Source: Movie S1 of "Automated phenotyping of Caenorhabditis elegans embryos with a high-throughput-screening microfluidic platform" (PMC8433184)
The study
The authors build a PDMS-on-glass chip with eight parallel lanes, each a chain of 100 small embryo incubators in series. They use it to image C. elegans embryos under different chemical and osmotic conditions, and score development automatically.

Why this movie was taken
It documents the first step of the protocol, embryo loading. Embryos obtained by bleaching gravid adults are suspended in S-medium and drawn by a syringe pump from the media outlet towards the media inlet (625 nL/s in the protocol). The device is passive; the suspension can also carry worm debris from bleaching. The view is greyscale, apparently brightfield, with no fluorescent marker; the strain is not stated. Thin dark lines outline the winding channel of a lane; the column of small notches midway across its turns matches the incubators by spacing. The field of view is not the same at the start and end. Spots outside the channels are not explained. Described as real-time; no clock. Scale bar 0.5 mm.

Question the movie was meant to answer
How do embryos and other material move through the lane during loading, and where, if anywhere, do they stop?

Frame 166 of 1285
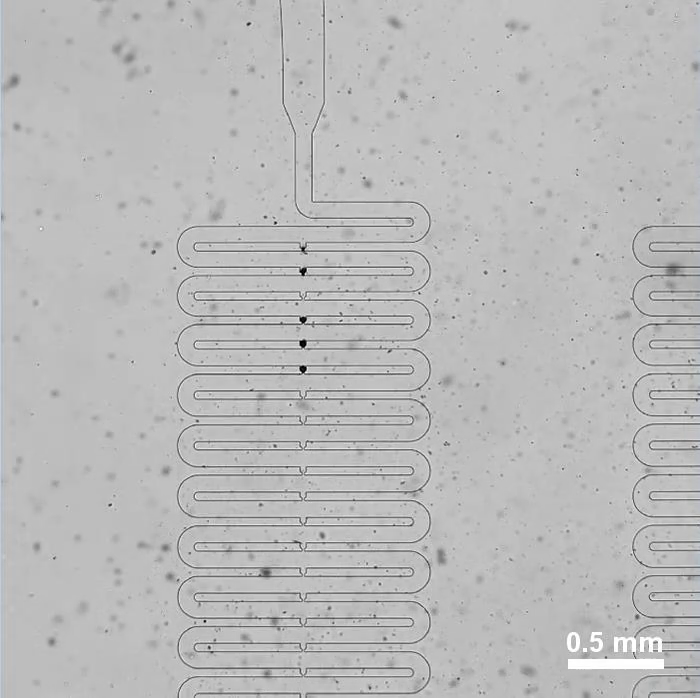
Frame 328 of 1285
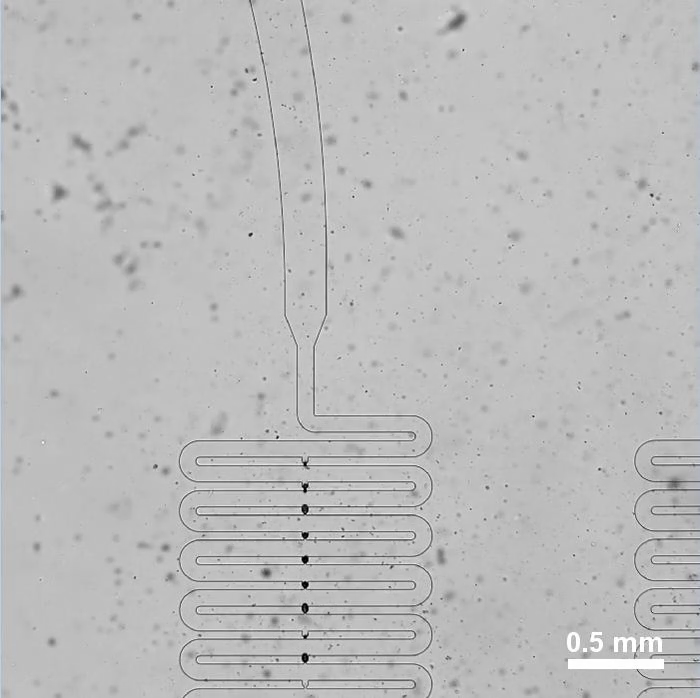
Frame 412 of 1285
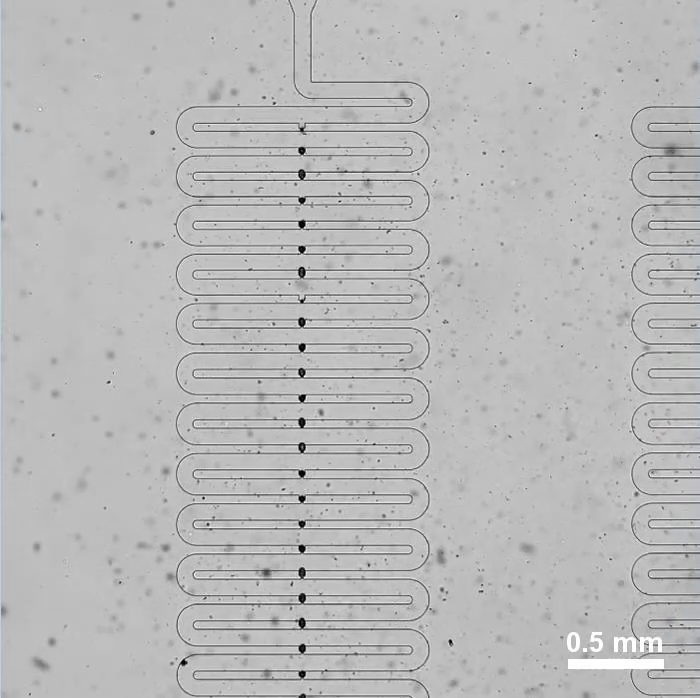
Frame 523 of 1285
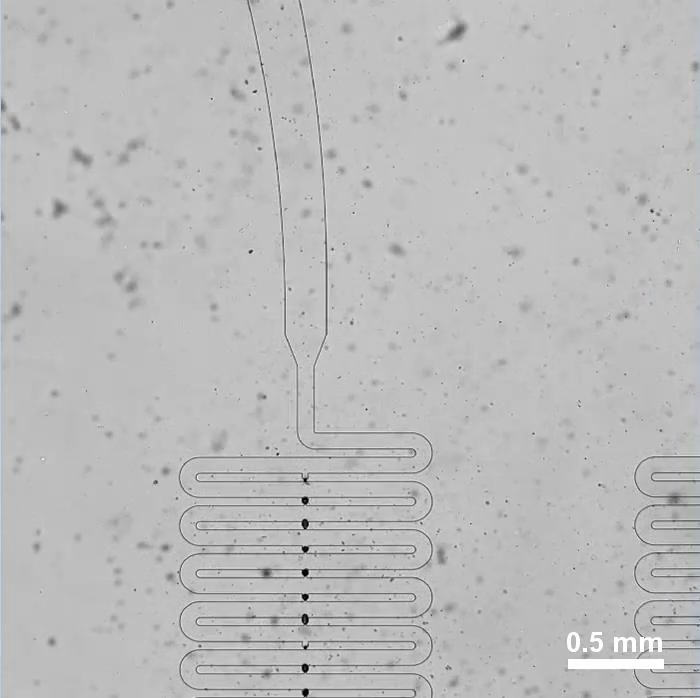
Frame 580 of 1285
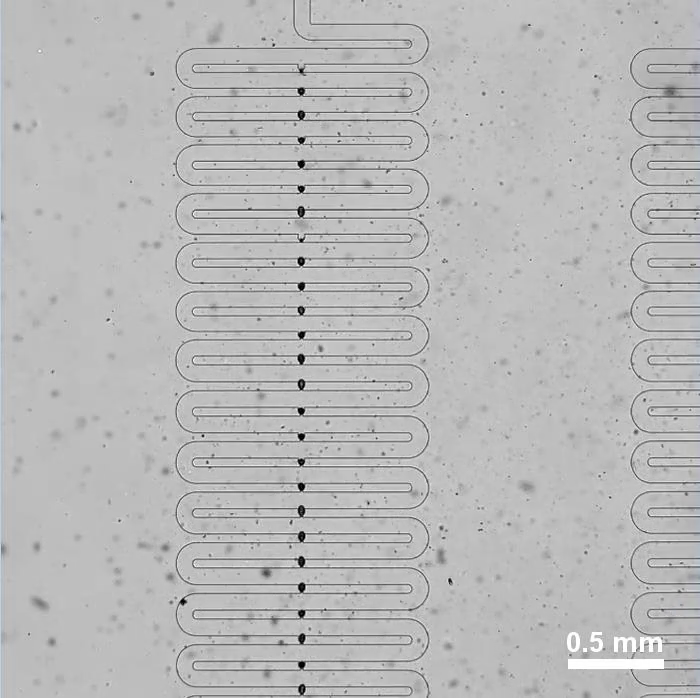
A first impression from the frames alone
Capture favours pockets of one handedness, and the favoured handedness may switch between arrival batches. Seen: at frame 475 the pockets at 38, 40, 42, 44 and 46 hold bodies while the odd ones between them are empty, and 31, 33 and 37 are also empty. Among sites 33-54, seven of eight occupants were even. At the later front (frame 621, by my count) 58 and 60 are filled while 57 and 59 are empty. In contrast, the five embryo-sized captures near frames 298-319 were all odd (7, 11, 13, 3, 9). Odd and even pockets lie on opposite walls relative to the direction of travel, so an egg that stays near one wall would pass close to every second pocket. A switch between batches would mean the side is set upstream, for example at the narrowing or the first turn, and kept through many bends. The wall-hugging cause is inference. Numbers are small: 7 of 8 or 5 of 5 alone could be chance, and site 71 (odd) also filled early at its front.

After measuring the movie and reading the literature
One stretch fills every second pocket, briefly
While worm eggs are loaded into a chain of 100 pockets, one stretch of 16 filled at almost every second pocket for a while, but the pattern was not seen along the rest of the lane or in clear batches, its cause was not seen, and passing eggs showed no shared preference for one wall.

What could not be tested comes first. No egg was followed through turns or seen just before its capture, and sites 32-46 were out of view until about frame 457-469, so the cause of their pattern is unseen.

Each pocket sits in the wall between two legs of a winding channel and opens upstream. Along the direction of travel, odd and even pockets lie on opposite walls, so the reader's geometry is right. I registered the movie on dust, numbered all 100 sites and read parity from turn side.

The central observation stands, in one lane. At frames 475-512 pockets 31-46 hold bodies at 8 of 8 even sites and 1 of 8 odd sites (p 0.001, about 0.01 after allowing for 13 snapshots). A simple independent-capture simulation did not reproduce it, so plain chance is strained. 58/60 full with 57/59 empty is also real.

The switch does not stand. The five early odd captures are real, but five of five is weak (0.06 two-sided), and soon afterwards 10, 12 and most of 14-24 filled with both parities. At the frame-621 front 67, 68, 69 and 71 are filled together with 58 and 60. None of seven later snapshots is biased, and order-resolved captures show no significant parity runs (15/22, p 0.13).

Wall-hugging was tested in passing bodies, which leave motion streaks. In 33 streaks the offset averaged -0.9 ± 9.2 µm with no handed bias (p 0.52), and bodies close in time shared a side in 49% of 35 pairs. In the frame 598-607 burst three of six lay on each hand, though some were 15 µm off centre. Injected streaks were recovered to about 2 µm. Wall memory is not supported, but is not excluded for the unseen filling.

A neighbour effect would give alternation with slips, but captures were no commoner below empty pockets (21/46) than below filled ones (26/46; p 0.40). That test is weak.

Pocket 11's occupant bulged through its gate, left, and was replaced, so empty does not always mean never filled.

Movie S2's end-state lanes (six stretches) show nothing beyond random spacing; Movie S3 cannot test the claim. The paper passages, Figs 1-2 and supplement text describe gradual filling and 84% occupancy, not order or parity; the Fig. S1-S2 images were not seen. The nearest opened paper, PMC6264106, already reports deflection to the trap wall and squeeze-through. What remains new is one transient, unexplained stretch of low biological interest.

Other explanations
1. Batch-specific wall side kept through many bends (first reader), about 15%. For: parity at 31-50 keeps one phase on both sides of the filled trio 34-36. Against: mixed parity at other fronts, no shared side in passing bodies. Not excluded for the unseen filling of 32-46.

2. Local coupling between neighbouring pockets, about 30%: an empty pocket discharges opposite the next mouth (geometry), or an egg missing one pocket is steered to the next. For: fits alternation that is stronger than chance; PMC6264106 describes deflection towards the trap wall. Against: captures 21/46 below an empty pocket versus 26/46 below a filled one, p 0.40, the wrong direction for that version. The test reuses sites and is confounded by position.

3. Chance in imperfect capture, about 30%. For: one strong stretch found after looking, other fronts and Movie S2 ordinary. Against: p 0.001 (about 0.01 corrected); the simulation never reproduced it.

4. Loss through the 10 µm gates leaving odd pockets empty, about 10%. For: site 11's escape. Against: no loss was seen at odd sites 31-45, though their earlier history is unseen.

5. Something else, about 15%. Numbering error is ruled out: alternation is visible at frame 475 and parity is read from turn side in each frame.

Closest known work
Nearest: PMC6264106 (opened by passages), an S-shaped loop with aligned traps. Cells deflect to the trap side wall when passing a trap and move along it to an empty trap; high flow squeezes cells through the slit. Same: trap-and-bypass loop, lateral position matters, squeeze-through as at site 11. Differs: cells, another trap layout, no odd/even filling in the passages read.

PMC4423638 (opened by passages): parent C. elegans embryo array, 20 incubators, simulated streamlines, progressive filling; no alternation in the passages read.

Not opened, abstracts only: PMC9416254 and PMC7594029 (resistance-based or sequential trapping); PMC6851121 and PMC10834497 (inertial focusing in serpentine channels).

Left as new: only one transient every-second-pocket stretch, unexplained.

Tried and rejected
A first sequential registration drifted and mis-indexed sites; replaced by loop-closed matching. Row-median streak detection was swamped by camera dust and chip spots; replaced by per-leg median subtraction with dust and persistence filters and visual review of 34 hits, one dropped at the wall. The streak script in a check crashed and was rerun. Movie S2 as an after-state of the S1 lane: debris outside the channel suggests the same chip and lane position, but occupancy differs at both ends, so reload, later capture or loss cannot be told apart; not used. Neighbour-state test: null.

